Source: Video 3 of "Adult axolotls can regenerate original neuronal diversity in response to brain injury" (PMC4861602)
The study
The authors cut out a small rectangle (0.8 mm x 1 mm) of the left dorsal pallium, part of the telencephalon, in adult wild-type axolotls (Ambystoma mexicanum), and examine the cells, tissue organisation, connections and activity at the site in the following weeks.

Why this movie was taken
It is the injured-animal half of a pair; a companion movie shows uninjured dorsal pallium. The brain was removed 11-15 weeks after injury and cut into 300 µm slices, which were stained with Fluo-4, a calcium dye that brightens when calcium rises in a cell. Single greyscale panel, labelled "Injured"; DP, dorsal pallium; V, ventricle. White dotted lines are drawn over the image; the paper does not explain them for this movie. Slices were imaged for 10 min at 3 frames per second, but the file may not keep every frame or that speed. No clock or scale bar is shown.

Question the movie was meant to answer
How does the calcium signal of individual cells in the previously injured dorsal pallium behave over time, with no stimulus described?

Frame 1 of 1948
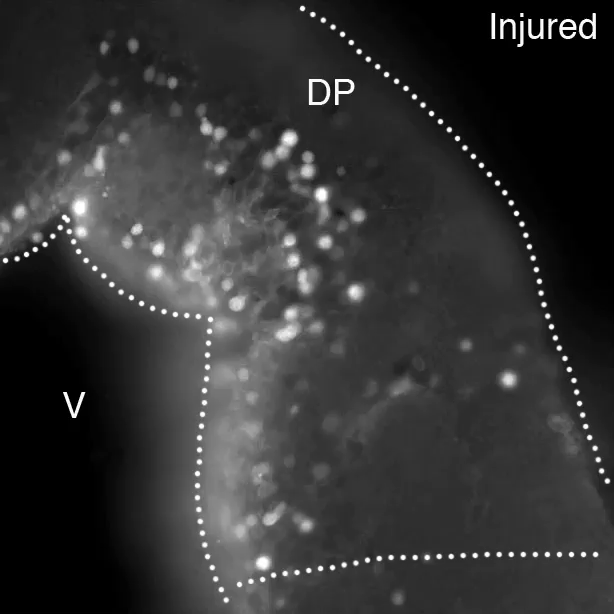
The dorsal pallium here is living tissue 11-15 weeks after a block was removed, and the question is whether its cells raise and lower calcium on their own. In the salamander pallium, ependymoglial cells line the ventricle and act as progenitors, neuronal cell bodies lie mostly just outside them, and their processes fill a broad cell-poor neuropil reaching the pial surface. In neurons, firing opens voltage-gated calcium channels, and synaptic input can add calcium through receptors. Fluo-4 should therefore report activity as a rapid brightening of the soma and a slower decay as pumps and exchangers clear the ion. Glia can also signal with calcium, usually more slowly, and the dye does not distinguish cell types.

In this frame, rounded, dye-filled somata crowd the periventricular tissue and ring a paler, cell-poor core beside the ventricle, while only scattered cells lie in the outer neuropil. The site thus contains many dye-retaining cells, although which ones were born after injury cannot be told, nor whether the uneven arrangement reflects repair. Some somata are far brighter than their neighbours, but one frame cannot separate high calcium from heavier dye loading, focal depth or a damaged cell with sustained calcium. Only changes over time within individual cells will reveal activity.

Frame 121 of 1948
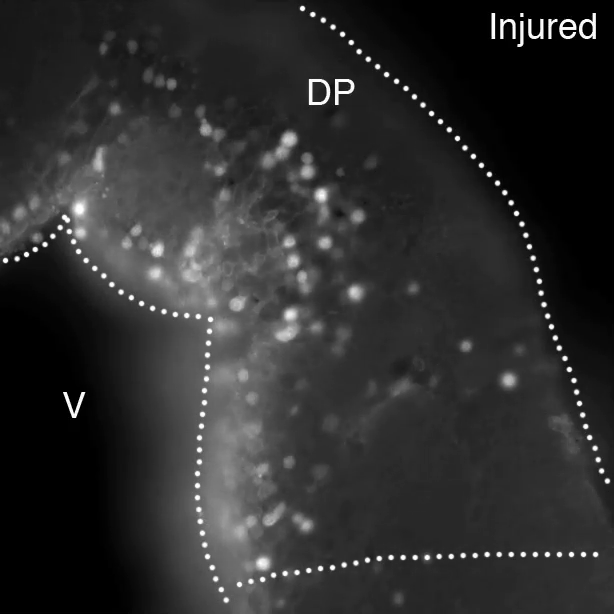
Several cells start calcium episodes of their own while most dye-filled somata hold steady or fade slowly. A soma on the far side of the ventricular corner brightens by about 45% between frames 37 and 49, then declines slowly. From about frames 101 to 121, a soma in the group farthest from the ventricle gains about half its signal, its neighbour jumps by about 40%, and single cells at the edge of the cell-poor core, in the outer neuropil and along the lower ventricular wall rise by 20-35%. If nearly every frame was kept, each rise takes only seconds, as calcium entry or release would. These last onsets fall within about 7 seconds in separate regions; shared drive is possible, but with this many active cells some overlap is expected by chance.

A soma just inside the ventricular lining instead loses about a third of its signal over some 40 seconds while the bright cell beside it persists. Calcium being pumped out after an earlier rise would do this, as would dye leaking from a damaged cell; no onset was caught to tell them apart. The tissue as a whole dims by more than a tenth, probably mostly bleaching, so rises are better evidence of signalling than losses. No wave crosses the field.

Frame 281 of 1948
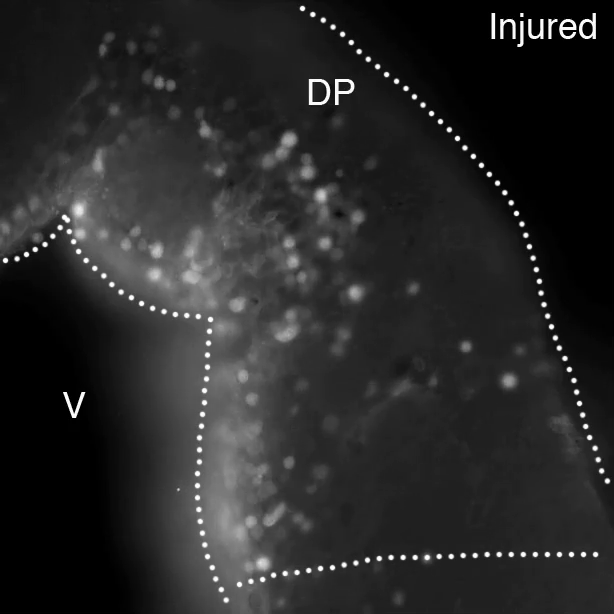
One cell fires off the largest calcium rise so far: a soma in the group farthest from the ventricle more than doubles its signal between frames 233 and 249, then has lost over half of that gain by 281. If nearly every frame was kept, calcium rose in about 5 seconds and began clearing within 10, the asymmetric shape expected when influx stops and pumps and exchangers take over. The same cell had a smaller rise just before frame 121, so it is recurrently active. A neighbour in the group nearly doubles at frames 217-241 and decays similarly, and another shows a brief rise of about 40% at frame 233. Such rapid rise and decay in single somata is not what focal drift would produce.

Other cells follow different courses. A soma at the edge of the cell-poor core and one along the lower ventricular wall peak by about frame 170 and then fall over tens of seconds. At the outer edge of the periventricular cluster, a bright soma stays level until about frame 137 and then loses nearly half its signal steadily by 281 while close neighbours persist, so bleaching alone is an unlikely cause; slow extrusion and dye loss from a failing cell both remain possible. The farthest group is active within a few seconds, which may reflect shared input or coupling, but there is no tissue-wide wave.

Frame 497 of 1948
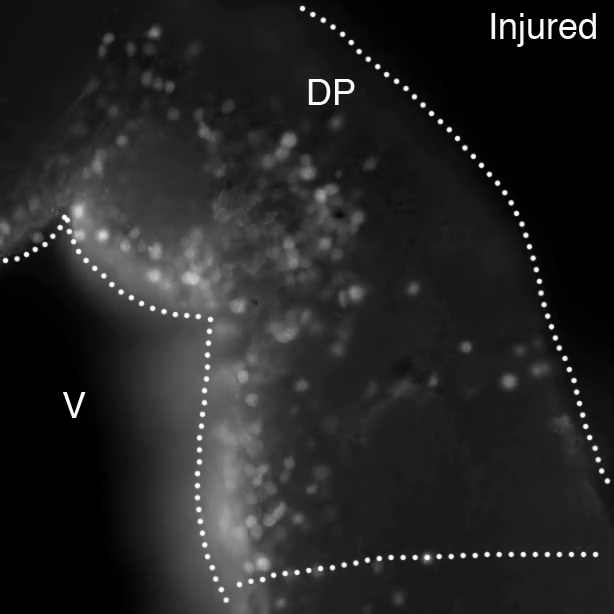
Activity is widespread here: at least ten somata begin calcium episodes, each on its own schedule. A soma near the pial surface jumps by about two thirds at frames 285-297 and holds that level for tens of seconds. A soma at the edge of the cell-poor core rises by about half at frame 289, recovers, rises again at about 361 and is rising once more by 497. The recurrently active cell in the group farthest from the ventricle brightens again at about frame 381, almost doubling and decaying over the next 15-20 seconds if nearly every frame was kept. Its rises now number three, about 40-50 seconds apart.

Near frames 445-465 several distant cells brighten within a few seconds: another soma in the far group nearly doubles, one just inside the ventricular lining rises by over 40%, and one beside the lower ventricular wall flashes briefly. Similar onsets in separated cells may reflect common input, but chance overlap is not excluded. The shapes differ, with quick decay in some and a plateau in others, so these are probably not all one kind of signal. Recurrent firing bursts fit the former, and prolonged firing or store release, in neurons or ependymoglia, could give the latter. Some somata also sharpen slowly through focal drift, but that does not explain abrupt rises followed by decay.

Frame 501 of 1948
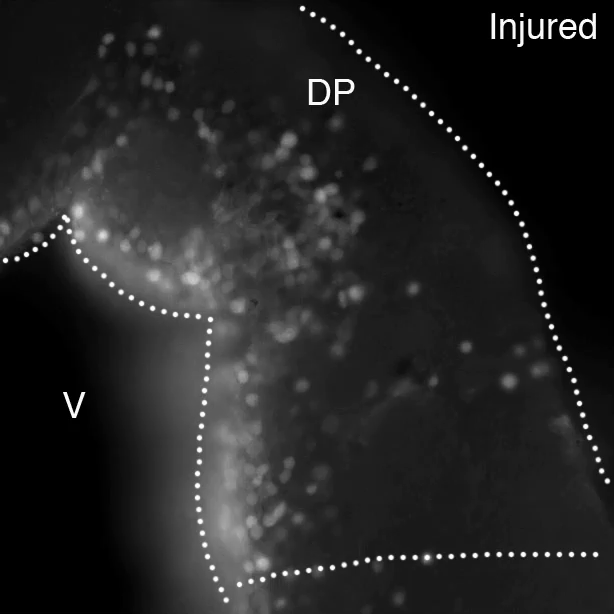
Even in about 1.3 seconds, if nearly every frame was kept, one cell begins a clear calcium rise: a soma at the edge of the cell-poor core near the ventricular corner brightens by about 20% between frames 497 and 501. No other measured soma gains nearly as much. A video-compression refresh falls in the same step and alters fine texture across the cluster, so the exact onset could be a few frames off, but a refresh would not single out one soma this strongly. Rapid entry through voltage-gated channels or fast release from stores could raise calcium this quickly.

A soma along the lower ventricular wall also climbs slightly, continuing a rise that began several frames earlier. The cell just inside the lining that brightened before frame 461 stays on its plateau, as do the scattered cells near the pial surface. A steady level over one second cannot tell repeated firing from slow clearance or a glial signal.

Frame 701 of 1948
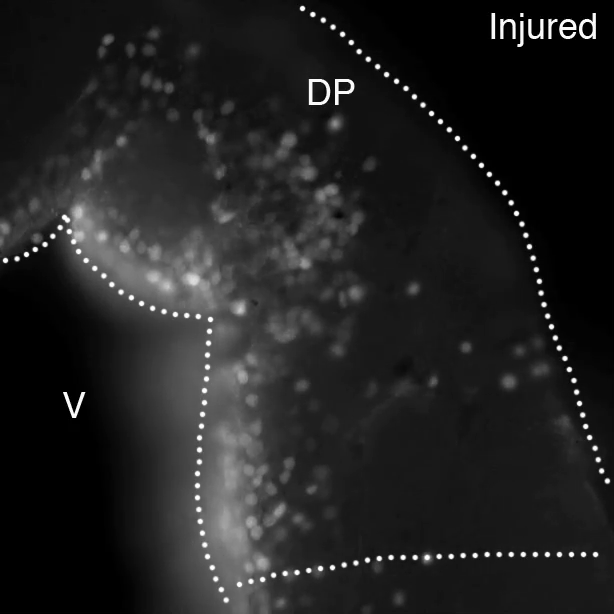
Calcium rises in a staggered series of separate cells, the busiest stretch for large single-cell events so far. A soma along the lower ventricular wall leads at about frame 553-573. An irregular, process-like profile beside the cell-poor core then gains about half its signal from about 590, the lone soma on the pial side of the main cluster rises by about 50% from about 605, and a soma at the rim of the core climbs by about 80% from about 617. A main-cluster soma and the one where the ventricular wall turns follow, each rising by a third to a half near frames 635-645. If nearly every frame was kept, the six onsets spread over some 30 seconds across regions far apart, with no simple path from cell to cell; independent activity or weak common drive both fit.

Their recoveries differ. The core-rim soma has lost most of its gain by 701, within about 20 seconds, while the pial-side and cluster cells still hold theirs. The lone pial-side soma also shows a smaller, brief rise near frame 550, so its activity is repeated. Quick decay fits a firing burst followed by extrusion; the plateaus need continued entry or release, or slow clearance. Just inside the lining, the soma that rose before frame 461 eases down gradually from about 530, as a slowly clearing cell would. The abrupt, staggered rises argue against focal drift as their cause.

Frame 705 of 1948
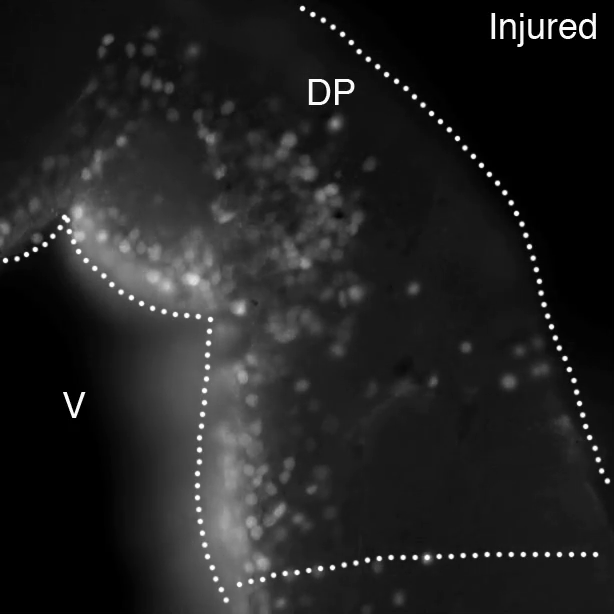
Many neighbouring cells raise calcium together: a patch of periventricular tissue near the ventricular corner, with the adjoining part of the cell-poor core, brightens within four frames. The patch is roughly ten somata across and gains about 6% on average, with single somata inside it up by 7-20%. A soma beyond the corner, one far from the ventricle and one at the pial side of the main cluster also step up, while the lower ventricular wall and the outer neuropil do not change. A lamp flicker would brighten everything, and a compression refresh would not pick out one region of tissue, so this is probably a real coordinated event.

If nearly every frame was kept, it recruits the patch in about 1.3 seconds or less. In cultured astrocytes, calcium waves spread at roughly 9-23 µm per second (PMC5640625), which would probably be too slow to cross ten somata in that time, so a burst of shared synaptic or electrical drive seems likelier; without a scale bar this stays a guess. The diffuse component fits neuropil processes taking part, although glow from cells out of focus would look alike. A faint rounded profile inside the core brightens in the same step, so it probably marks a cell that joins the event. The earlier risers, on the pial side and where the wall turns, stay bright.

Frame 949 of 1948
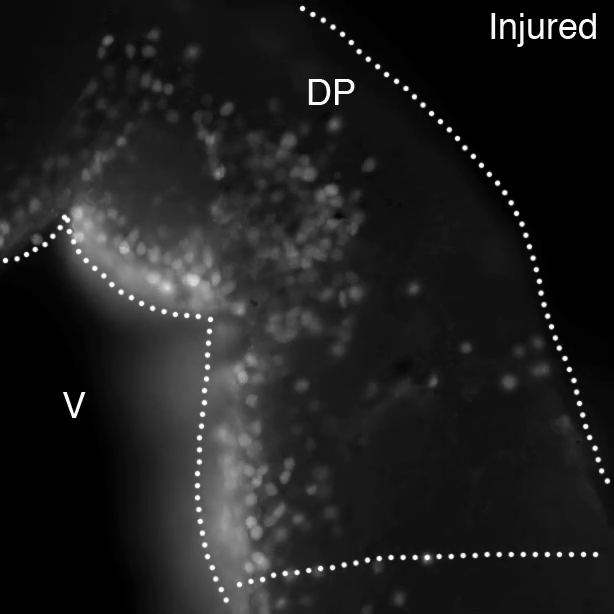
The coordinated rise near the ventricular corner subsides first: the patch loses about half its gain within about 15 seconds, if nearly every frame was kept, with a few somata staying high longer. That slower, shared decay is what calcium clearance would produce after one brief common trigger. The lone soma on the pial side of the main cluster, the soma where the ventricular wall turns and the irregular profile beside the cell-poor core also end dimmer, each giving back most of its earlier gain as extrusion overtakes influx.

New single-cell episodes replace them. Main-cluster somata rise by a third or more from about frame 737, and an active cell in the group farthest from the ventricle responds again at about 773. Just inside the lining, one soma gains over 20% between 785 and 825 and then stays high, only slightly lower by 949, while the bright cell beside it barely changes. Such a plateau fits prolonged firing or slow glial release better than one short burst. Between about 885 and 949, somata along the lower ventricular wall, at the core's edge and beyond the corner rise in loose succession, the lower-wall cell by about a quarter. These onsets are spread over tens of seconds and do not travel as one wave.

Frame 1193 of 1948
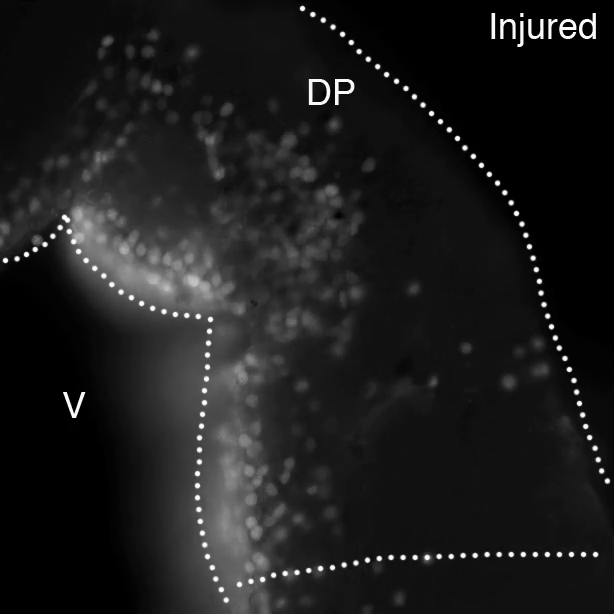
Most cells drift down together over this interval, but a few start calcium episodes, so activity has thinned rather than stopped. The clearest is a soma at the edge of the cell-poor core toward the ventricular corner: it brightens by over a third between about frames 969 and 985, stays high for tens of seconds and has lost over half of the gain by 1193, if nearly every frame was kept. A soma in the main cluster nearest the lower wall gains about a quarter soon afterwards and then stays raised. Late in the interval, the recurrently active cell far from the ventricle shows a weak rise near frame 1121, and a dim soma beyond the corner rises by about a fifth from 1153. Sustained entry or repeated release would keep the first two cells high.

Other cells clear calcium. At the opposite, pial-side rim of the core, a soma that had brightened just before 949 peaks near 1000 and falls by about a fifth. Just inside the ventricular lining, the soma whose episode began before frame 827 keeps losing contrast, somewhat faster than its bright neighbour. The neuropil and the diffuse glow also dim, as bleaching would predict, so small losses elsewhere say little. No coordinated rise like that at frames 701-705 recurs here. Faint profiles inside the core remain visible, as dim resident cells would.

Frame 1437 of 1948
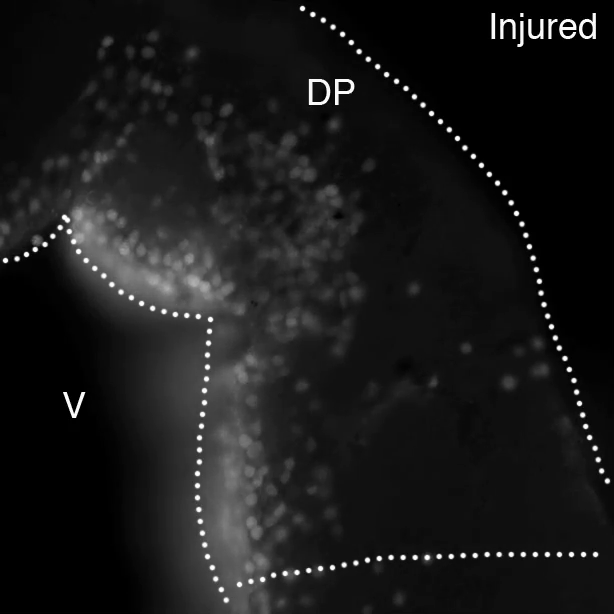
A small group of neighbouring cells near the ventricular lining starts new calcium episodes, although most of the tissue only dims. One soma in the row facing the cell-poor core rises first, and another a few cells along gains over 10% by about frame 1205; both settle back over tens of seconds. Between about 1213 and 1241 a third soma in this row brightens by about a fifth and then declines slowly until 1437, if nearly every frame was kept. Three nearby onsets within about 15 seconds could reflect local signalling between cells, by synapses, gap junctions or released transmitter, but chance is not excluded with so few events.

A soma at the edge of the core toward the ventricular corner dips and then partly recovers from about 1290, a slow change that may be calcium or focus. The brightest soma just inside the lining keeps its lead while dimming slightly, and the cells near the pial surface and in the main cluster fade with the diffuse glow, probably through bleaching or dye loss. Large episodes are now sparse, though weak or brief firing could be missed as the dye dims.

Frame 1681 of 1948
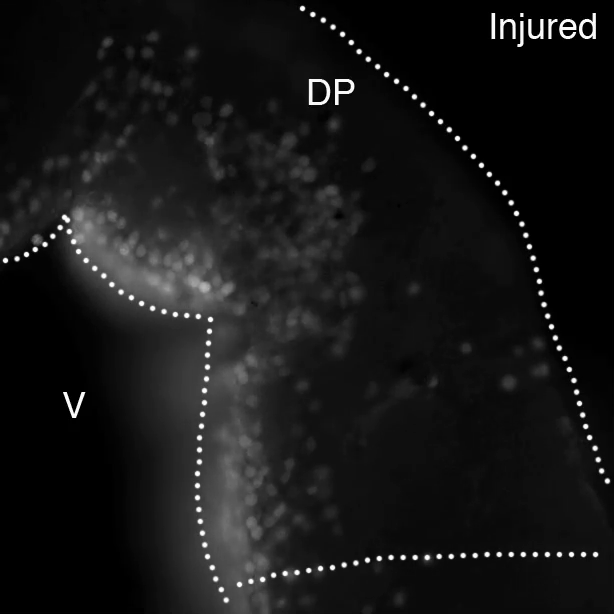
One ventricular cell fires repeatedly: just inside the lining, the soma next to the previously brightest cell rises at about frame 1480, again and more strongly at 1530-1550, and a third time near 1655. It falls back most of the way between the last two. If nearly every frame was kept, the peaks are some 20 and 37 seconds apart and each takes seconds to rise, so this is an irregular train of calcium entry or release, not one prolonged plateau. Recurrent bursts of firing or repeated store release, in a neuron or an ependymoglial cell, could drive it. It is not the cell whose episode began before frame 827, which lies on the other side of the persistently bright soma.

A further soma beside it gains a little at about frame 1530, and a dim one at the far edge of the cell-poor core rises by about a quarter from 1445 and then decays slowly. Along the lower ventricular wall, a soma holds until about 1520 and then loses a quarter of its signal in some 20 seconds. Clearance after sustained activity, or loss of dye, could explain that fall; it is too fast and local for bleaching. The main cluster and outer neuropil mostly dim together, and no coordinated rise is evident.

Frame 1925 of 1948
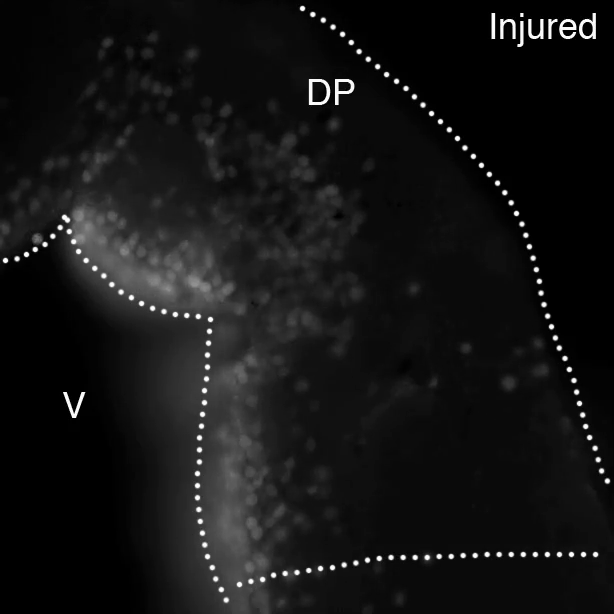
One periventricular soma abruptly loses its signal while the tissue around it briefly brightens. From about frame 1757 a patch about four somata across gains some 6%, with two neighbouring somata rising more than the rest. The soma, which had its own episode from about 1213, then drops by about a third between 1765 and 1809 and ends almost indistinguishable from its surroundings. If nearly every frame was kept, the loss takes about 15 seconds and the halo fades over much the same time. Ordinary calcium extrusion should not take a cell well below its earlier resting level, so the likeliest reading is membrane failure: dye leaks out, and either the dye binds the abundant extracellular calcium or the contents excite neighbours. A local calcium response that precedes the loss is also possible, since the halo comes slightly first.

The ventricular cell with the repeated rises winds down. It declines from 1681, rebounds briefly with the halo near 1770 and then fades for the rest of the interval, losing more than its bright neighbour does. Elsewhere, cells and diffuse glow mostly decline together, probably through bleaching or dye loss. A fading cell in an ageing slice therefore need not be a cell at rest.

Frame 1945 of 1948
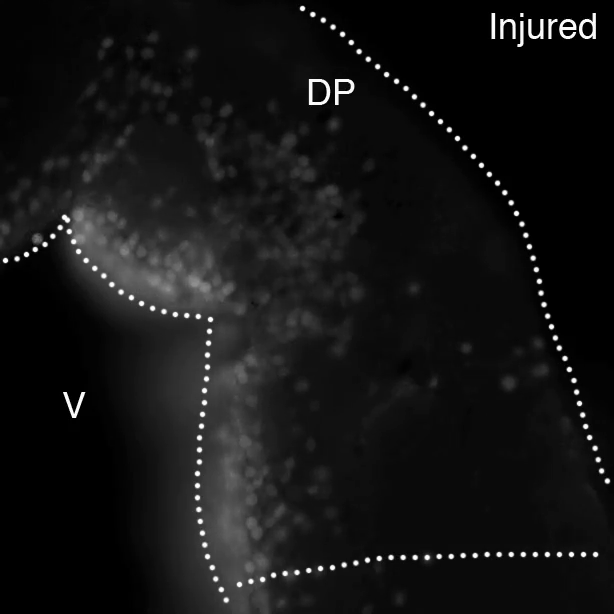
A dim cell inside the cell-poor core raises its calcium at the end: a faint profile gains about a fifth of its signal between frames 1925 and 1937 and holds it at 1945. If nearly every frame was kept, the rise takes about 4 seconds, so even a weakly labelled cell in this late, bleached recording can still signal. The core is therefore not merely empty neuropil. The ventricular cell that fired repeatedly stays near its lowered level, the soma that lost its signal does not recover, and the other cells keep their relative brightness.

Across the movie, the previously injured pallium contains many cells that raise and clear calcium without a described stimulus, several of them repeatedly. Most events are single-cell, but one patch near the ventricular corner rose together at frames 701-705. The rises take seconds and the decays tens of seconds, which fits firing bursts, slow store release or glial signalling. Fluo-4 loads glia preferentially in brain slices (PMC11727817), so cell type cannot be assumed. Showing that the cells are neurons, new and connected would need markers, birth-dating and electrical recordings.

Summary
Neurons raise calcium when they fire or receive input, and glia can release it from stores; pumps and exchangers then clear it. Fluo-4 reports both. Times assume nearly every frame was kept at 3 per second. In this pallium, 11-15 weeks after injury, dye-filled somata crowd the periventricular tissue around a cell-poor core, and dozens show abrupt calcium rises. One soma far from the ventricle rises by about 40% to 150% three times, near frames 117, 240 and 381 (0.7, 1.3 and 2.1 min). Six separate cells rise in turn between about 553 and 645 (3.1-3.6 min). At 701-705 (3.9 min) a patch about ten somata across near the ventricular corner brightens together in about 1.3 seconds. Large events then thin out. A ventricular soma peaks three times between about 1480 and 1660 (8.2-9.2 min). Near 1765 (9.8 min) another soma loses its signal as a brief halo surrounds it, probably through membrane failure. Most rises take seconds and decays take tens of seconds, over a general dimming that is probably bleaching.

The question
Yes: individual cells in the previously injured pallium raise and clear calcium spontaneously, many with a fast rise and slower decay. An automated count of local rises above 10% found about 80 events in about 50 cells, mostly before frame 1000. Most onsets are scattered, and their coincidence overall is no clearer than chance; the event at 701-705 is the exception. The companion uninjured slice gave a similar count, 77 events in 55 cells, also mostly early, and had its own shared rise near frame 473, which spread over much more of the field. One slice of each cannot establish equivalence or difference. Slow focal sharpening, compression and 8-bit display limit weak events and exact onsets. Cell type, birth after injury and connectivity cannot be judged here.

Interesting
1. A local patch rose together at 701-705, while the uninjured slice's shared event covered most of its cells. Regenerated circuits might be coupled over a shorter range; low confidence from one event in each. The shared rise itself is fairly certain. Test with many slices, paired recording, and blockers of synapses and gap junctions.

2. Clear events concentrate before about frame 1000 in both injured and uninjured slices. Activity may run down under illumination, or cells may be recovering from slicing; bleaching also hides late events. Fluo-4 can itself induce slow calcium spikes in rat suprachiasmatic neurons (PMC2835761), so dye-driven activity is possible too. Test with delayed imaging, lower light and a genetically encoded indicator.

3. The ventricular lining near the corner brightens by about 30% between frames 249 and 949 while the neuropil loses nearly half its signal. Bleaching cannot produce a gain, so ependymoglia there may slowly raise calcium or take up dye; focal drift could contribute, and the cause is uncertain. Test with confocal imaging, a calcium-insensitive dye and ependymoglial markers.

